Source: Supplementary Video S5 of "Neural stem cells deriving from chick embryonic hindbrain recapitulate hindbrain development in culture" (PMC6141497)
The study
The authors dissect hindbrains from stage 18 HH chick embryos (about 3.5 days), dissociate them into single cells, and grow them to study neural stem cells and the floating cell clusters (neurospheres) they can form.

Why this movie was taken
It is part of the live imaging used to follow cell and cluster behaviour early in culture. Hindbrains were electroporated in ovo at stage 15 HH with a GFP plasmid, harvested at stage 18 HH, and seeded at high density (1.5 × 10^5 cells/ml). Imaging began about one day later. Single panel: transmitted light (grey) shows all cells and aggregates; green marks the cells expressing GFP, so unlabelled cells appear only in grey. Two fixed red arrows were added by the authors to point out a region of interest. The methods give a 10× objective and one image every 5 min, for up to about 18–24 h; no clock is printed. Scale bar 100 µm.

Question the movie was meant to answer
How do the aggregates, especially those near the arrows, behave over time in shape, position and relation to their neighbours?

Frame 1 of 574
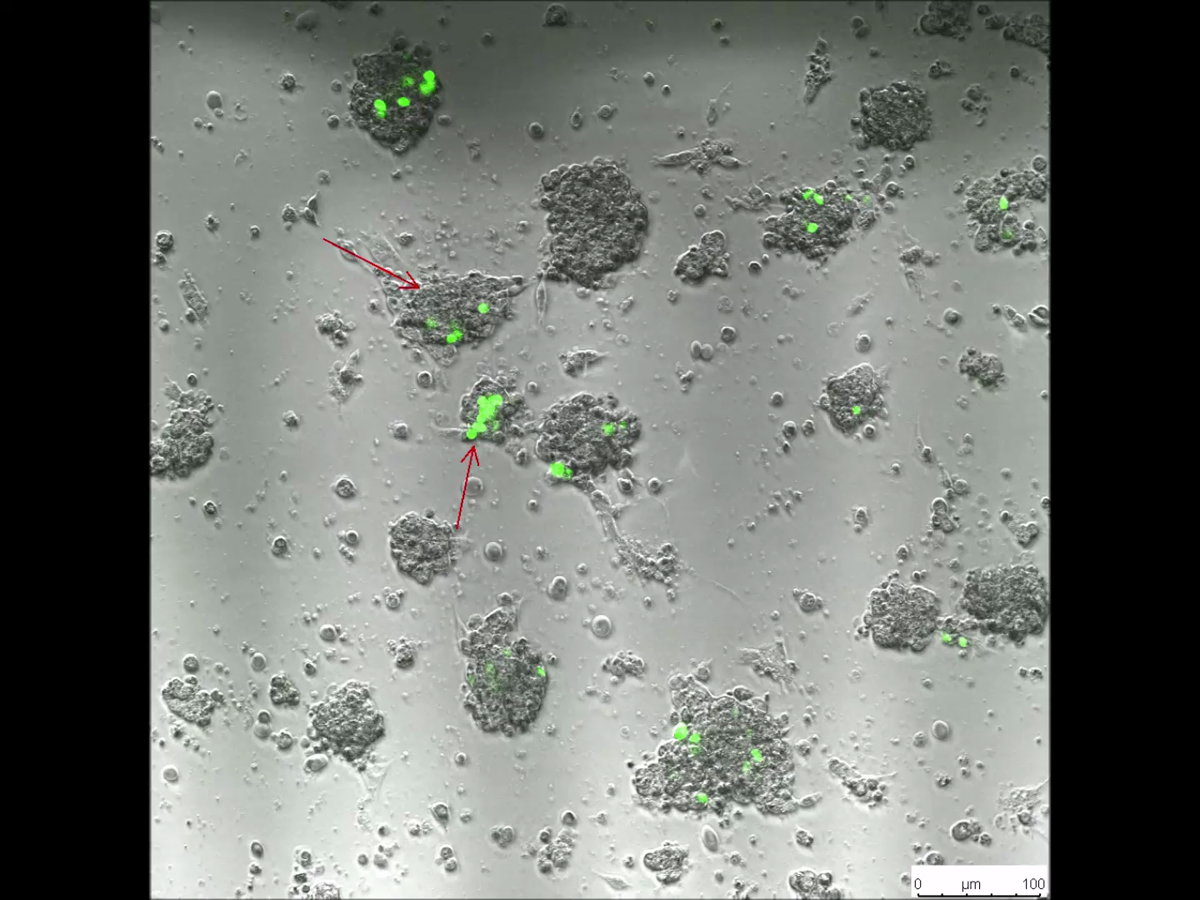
These are cells from the embryonic chick hindbrain, probably mostly neuroepithelial progenitors with some newborn neurons, rebuilding contacts about a day after dissociation. In the intact neural tube, progenitors are held together by cadherin junctions and anchored to a basal lamina. Stripped of both, they can re-adhere to one another, grip the dish, or die. Neurospheres are often treated as clones of single stem cells, a disputed assumption (PMC3367915), so the movie tests whether clusters stay separate and grow by division, or move and fuse.

Clusters roughly 50–140 µm across already sit among single cells and small clumps. Most must have formed by aggregation, because a day of division could not turn one cell into so many. The GFP fits this: a few labelled cells lie in mostly unlabelled clusters, as expected if electroporated and non-electroporated cells mixed, although plasmid loss during division could also produce a mosaic.

Many clusters are not free spheres. The upper arrowed one is wedge-shaped, with elongated cells gripping the substrate and a drawn-out corner pointing at its large neighbour. That corner is a remnant rather than a new outgrowth: in the paper's preceding movie of this same field (Movie 4), the two were one long aggregate, roughly 7 h earlier if images are 5 min apart, and parted until only strands joined them. The lower arrowed cluster, smaller and rich in GFP cells, lay against the upper one then and has since moved off. It now nearly touches the cluster beside it, which sends a cellular strand to another clump. Such links could transmit traction, but one frame cannot show movement.

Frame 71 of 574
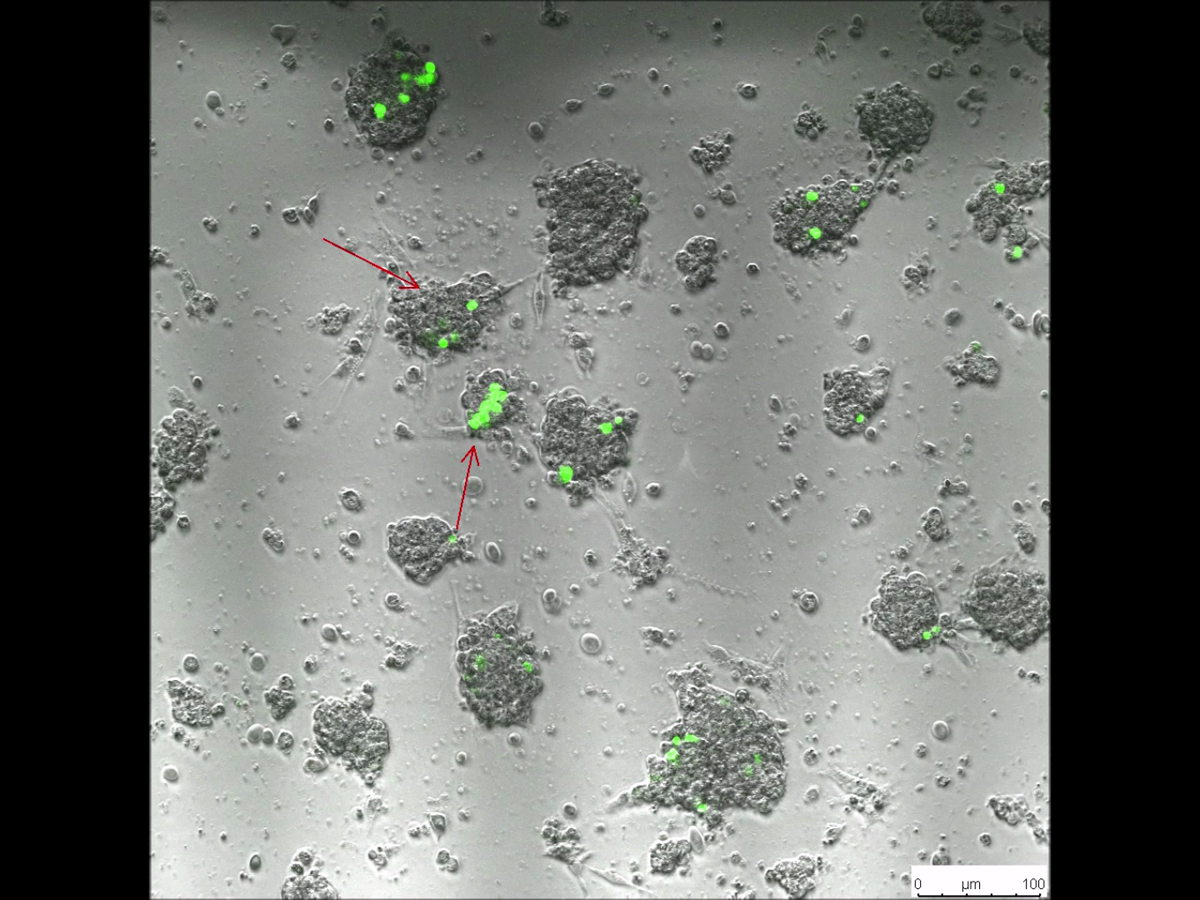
The clusters are mainly compacting over this interval, with no clear fusion between the large ones. In the oval cluster farther below the lower arrow, a neck of loosely packed cells is drawn gradually into the main body, and the GFP-bearing cluster at the upper left also blunts its pointed end. Cadherin adhesion and cortical actomyosin tension probably drive this by favouring cell–cell contact over exposed surface, as in other embryonic tissues, where adhesion and contractility together set tissue surface tension (PMC10403547).

Substrate grip and old attachments oppose the rounding. The upper arrowed cluster stays angular, with elongated cells beside it. Its corner facing the large neighbour, the last remnant of their former union, pulls out into a thin strand as the rest of the cluster draws back, so these two are finishing a separation. At the upper right, a labelled cluster becomes smoother and tapers into a link with the cluster above it. These strands could carry tension, but thinning alone does not prove pulling.

The arrowed clusters remain separate, and the lower one's GFP cells stay grouped while shifting slightly. Compaction can therefore reshape a cluster without division.

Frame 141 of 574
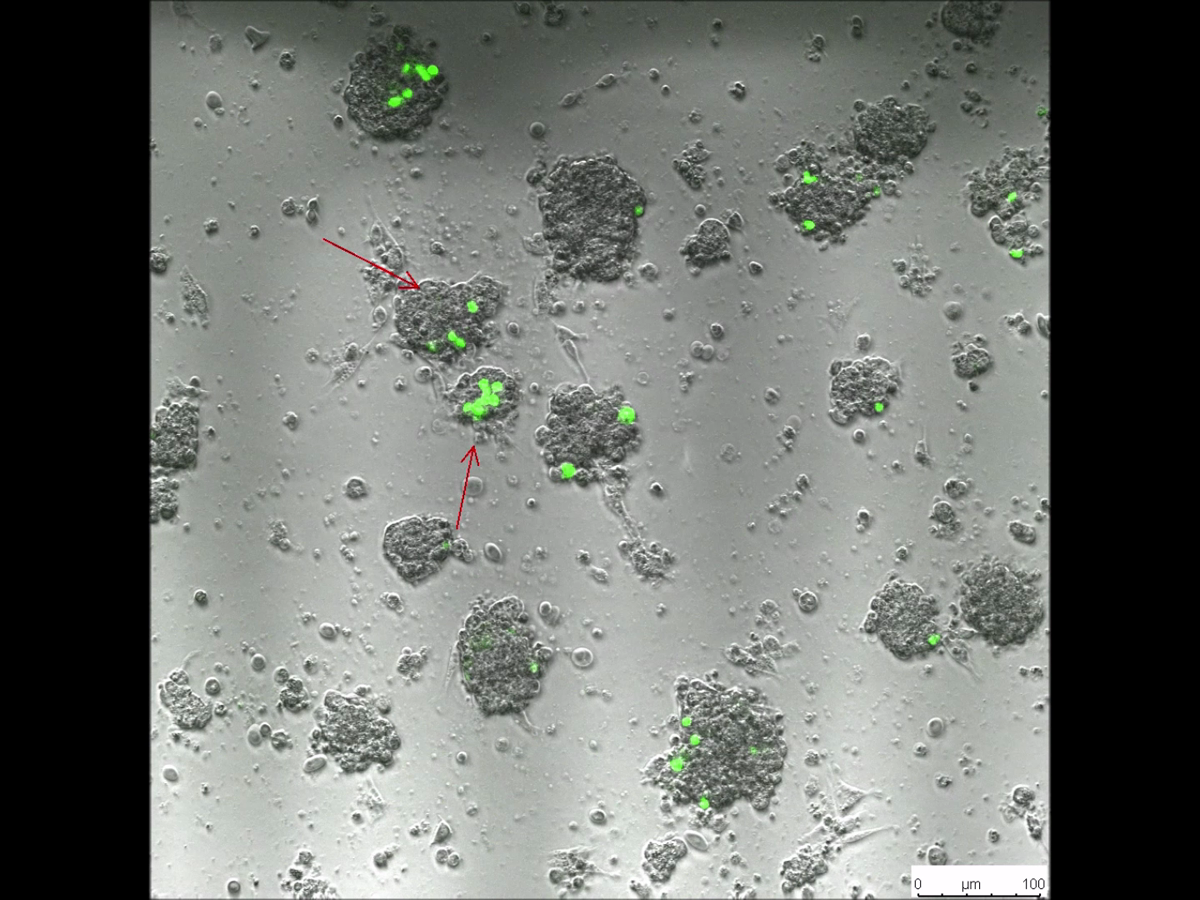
The clusters are exchanging old anchors for new links, losing some grip on the dish and on former partners as they round up. The upper arrowed cluster loses the strand to its large neighbour, leaving a blunt corner and completing their separation. The elongated cells beside it shorten into clumps. The largest labelled cluster also withdraws its pointed foot late in the interval.

Meanwhile the arrowed clusters become connected before their bodies meet. The upper one sends slender processes down from its base and the lower one sends a process out sideways. Around frame 121 the two line up as one continuous curved link, which then shortens to a short process along the flank while the lower cluster edges up against the upper one and away from its right-hand neighbour. Contraction of this link could be pulling them together, though the processes may only follow the movement. In other neural stem cells, filopodia can start adhesion between spheres (PMC3367915).

At the upper right, the link between the labelled cluster and the one above shortens and widens into a loose bridge, largely because rounded cells fill the gap. The lower arrowed cluster's GFP cells change from a row to a compact group, and labelled cells in the upper-left cluster also draw closer, which could reflect neighbour exchange or cluster rotation.

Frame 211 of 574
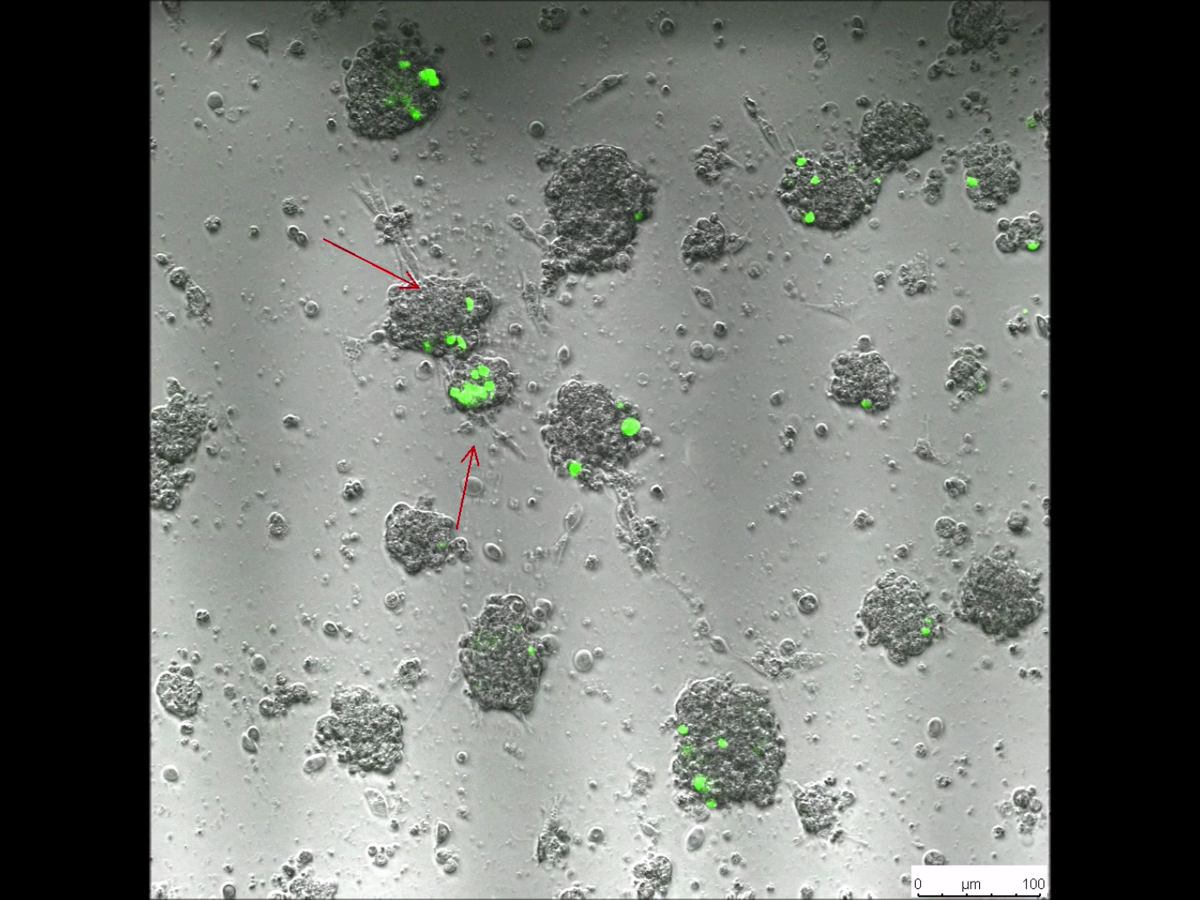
The two arrowed clusters now meet, so contact here comes from whole clusters moving rather than from growth. The lower cluster moves up gradually, while its gap to the right-hand neighbour stays open. Their edges first touch around frame 150, and by the end it is pressed against the upper cluster. The slender process that linked them beforehand still runs along their left flank, so it may help hold them together. They are probably beginning to adhere, but a notch persists and their GFP cells remain in separate groups, so they have not merged or mixed.

Grip on the dish is lost and regained at once. The upper cluster rounds off its right corner, yet elongated cells now run from it to the small clump above, and others extend beneath the lower cluster. They could exert traction, though the lower cluster moves away from those beneath it.

Contact does not guarantee rapid fusion: the upper-right pair stays two-lobed even as the labelled partner rounds up. At the far right, a loose labelled aggregate separates into two, each keeping GFP cells, probably because internal cohesion pulled each half together faster than their weak bridge could hold. Clusters can therefore divide as well as join.

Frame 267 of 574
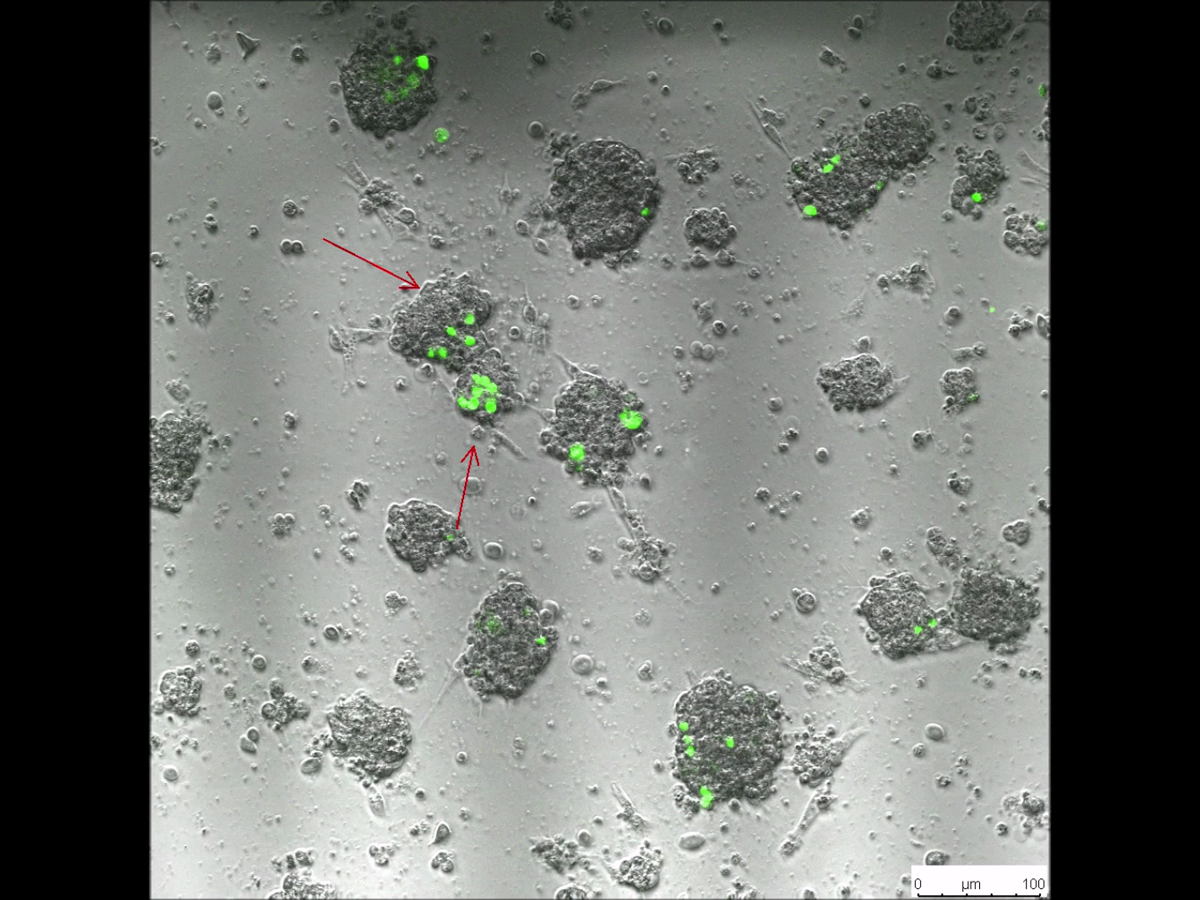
The arrowed clusters have moved from touching to joining. The notch between them fills gradually until a broad neck of cells connects them, probably as new cadherin contacts spread and cells rearrange along the seam. The lower cluster's GFP cells stay largely in its own lobe, so joining precedes mixing. The upper-right pair goes further: its two lobes merge into one elongated mass, so the fusion that had stalled was only slow. At the lower right, two separate clusters become bridged at their facing edges.

Below the right-hand neighbour, a chain of cells stretches into a thin strand, then loses that link, and its far cells gather into a clump. This supports tension in such strands, although simple detachment is possible.

Clusters also lose cells. A GFP cell at the upper-left cluster's rim comes out, remains rounded nearby and dims, perhaps because it is dying. Cluster size therefore reflects fusion and shedding, and cannot be read as division alone.

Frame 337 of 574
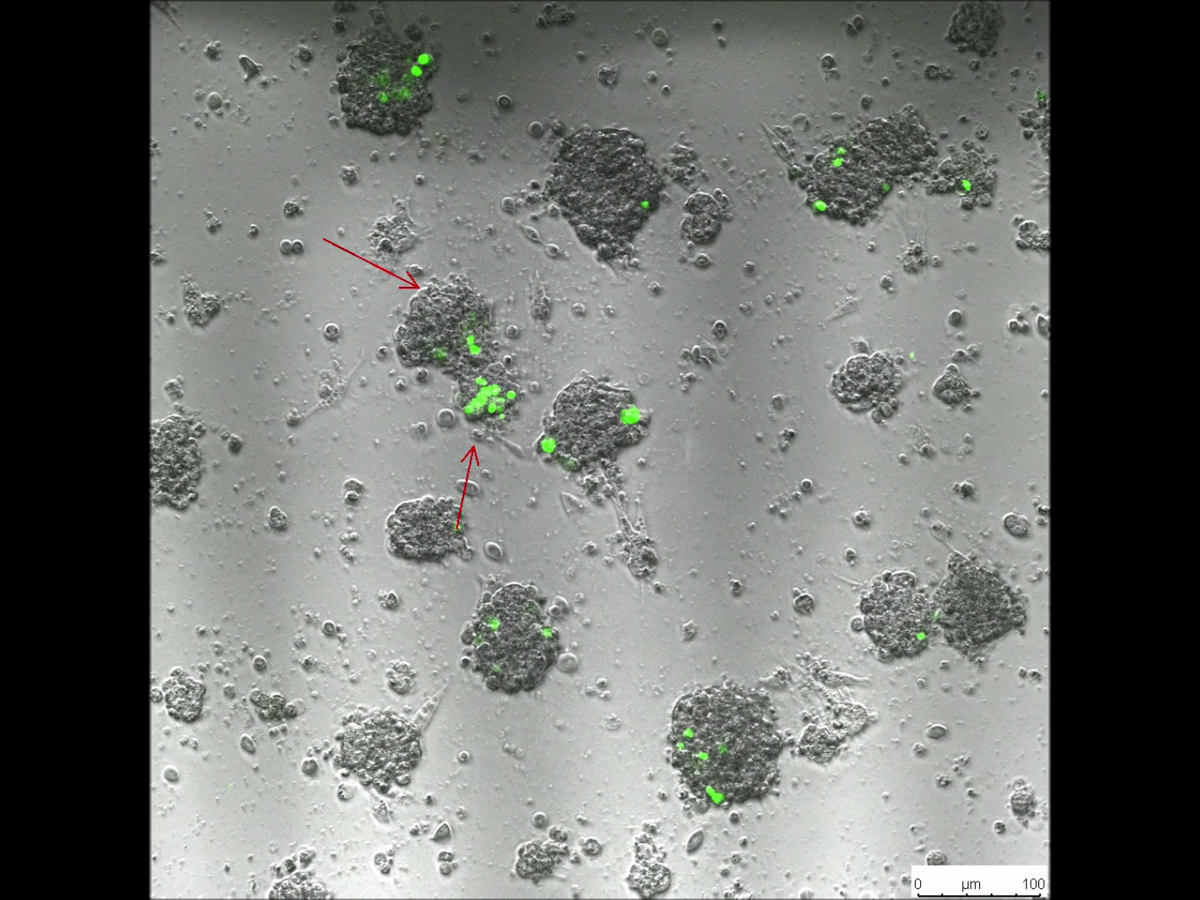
Fusion is spreading by recruitment of neighbours. The small labelled aggregate at the upper right, one half of the earlier split, is drawn late in this interval into contact with the fused mass. At the lower right, the unlabelled cluster shifts toward its partner and the strand along their lower edge disappears. They now meet at a narrow contact, so the bridge probably shortened, though it could have been absorbed.

Single cells also pass between clusters. At the lower left, an elongated cell leaves the edge of the labelled oval cluster, crawls along its own long process across the open dish, and joins the unlabelled cluster below, trailing a process back toward its origin. Such exchange would make clusters mosaic even without fusion.

The arrowed pair stays joined but two-lobed. Its upper lobe rounds as the flat cells at its left lose contact with it, consistent with lost anchorage. Upper-lobe GFP cells gather near the neck while others dim, perhaps by sinking out of focus, so mixing is still unproven.

Within the right-hand neighbour, one GFP cell travels along to the outer rim while the other stays near its place, which in-plane rotation alone cannot explain. At the upper-left rim, a bright GFP spot resolves into two cells. Two bodies could already be made out there earlier, so an overlapping pair moving apart is likelier than a division. The shed cell there fades away, making death more likely.

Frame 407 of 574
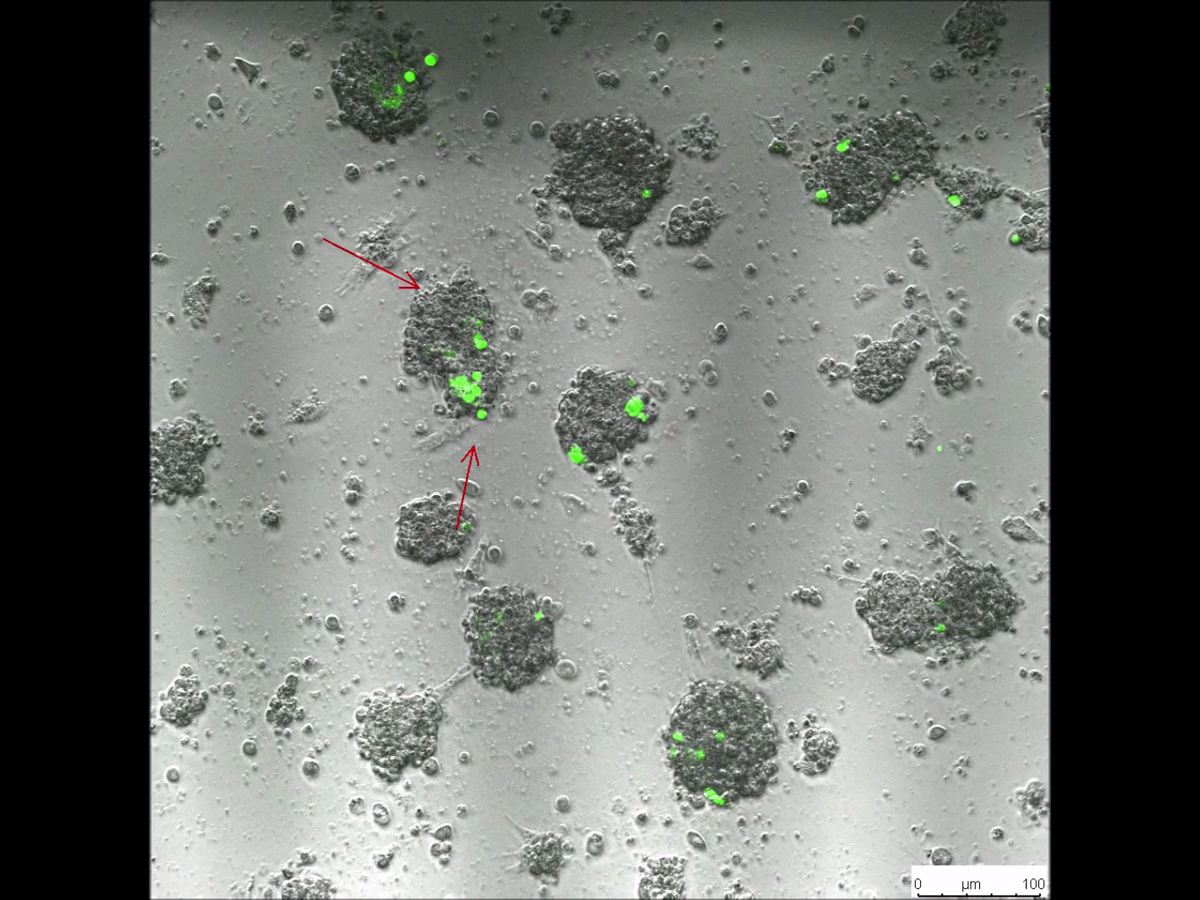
The arrowed pair has moved from joining to becoming one body. The waist between the lobes persists at first, then fills mainly late in the interval, leaving an elongated mass. This fits cohesive cells rearranging to reduce exposed surface. GFP cells are still concentrated in the former lower lobe, so fusion is well ahead of mixing. The lower-right pair also broadens its narrow contact into a wide seam.

A migrating cell becomes a new link. The elongated cell that crossed from the labelled oval cluster now sits on the unlabelled cluster at lower left with its process pointing back. The process lags short of the oval cluster at first, then reaches it around frame 400, and a taut-looking strand joins the two clusters. The unlabelled cluster's body creeps forward before contact too, by roughly 15 µm, so grip on the dish probably supplies some of the pull.

Beside the large labelled cluster near the bottom, by contrast, the loose spread cells withdraw and gather into two separate clumps. One upper-left GFP rim cell moves outward and now sits at or beyond the edge, possibly being shed.

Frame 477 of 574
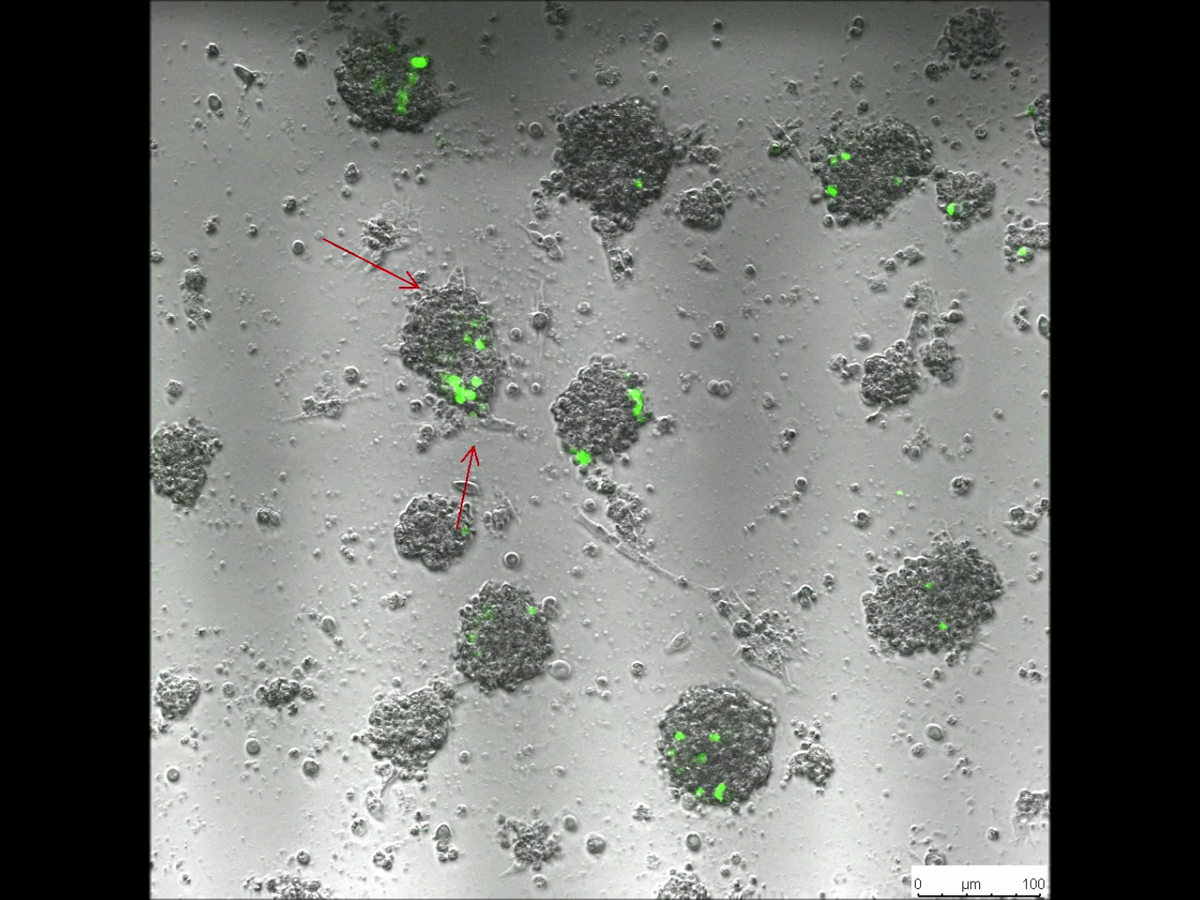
Tethered clusters are being drawn together, which strengthens the idea that these links carry pull. The strand from the lower-left unlabelled cluster shortens and thickens until only a narrow, cell-filled contact remains, and that cluster's body does most of the moving. Contraction probably contributes, though cells also seem to move into the link. Between the next two clusters up, loose cells instead gather into a separate clump.

A cable is forming below the right-hand neighbour from cells that crawl on the dish. A spindle-shaped cell migrates up to the loose cells hanging from that neighbour and aligns with others, and their slender processes lengthen until, late on, they reach the clump above the big labelled cluster. Its near end rests on the dish beside the loose cells, so it does not clearly tether the neighbour itself. The clump it reaches spreads again, so its earlier gathering was reversible.

The lower-right pair rounds into one mass. The arrowed body stays elongated with its GFP cells concentrated low, while flat cells reach from its base toward the right-hand neighbour, perhaps holding it out of round.

At upper left, the outlying GFP cell rejoins its companion at the rim, so the shedding suggested in note 407 was not borne out.

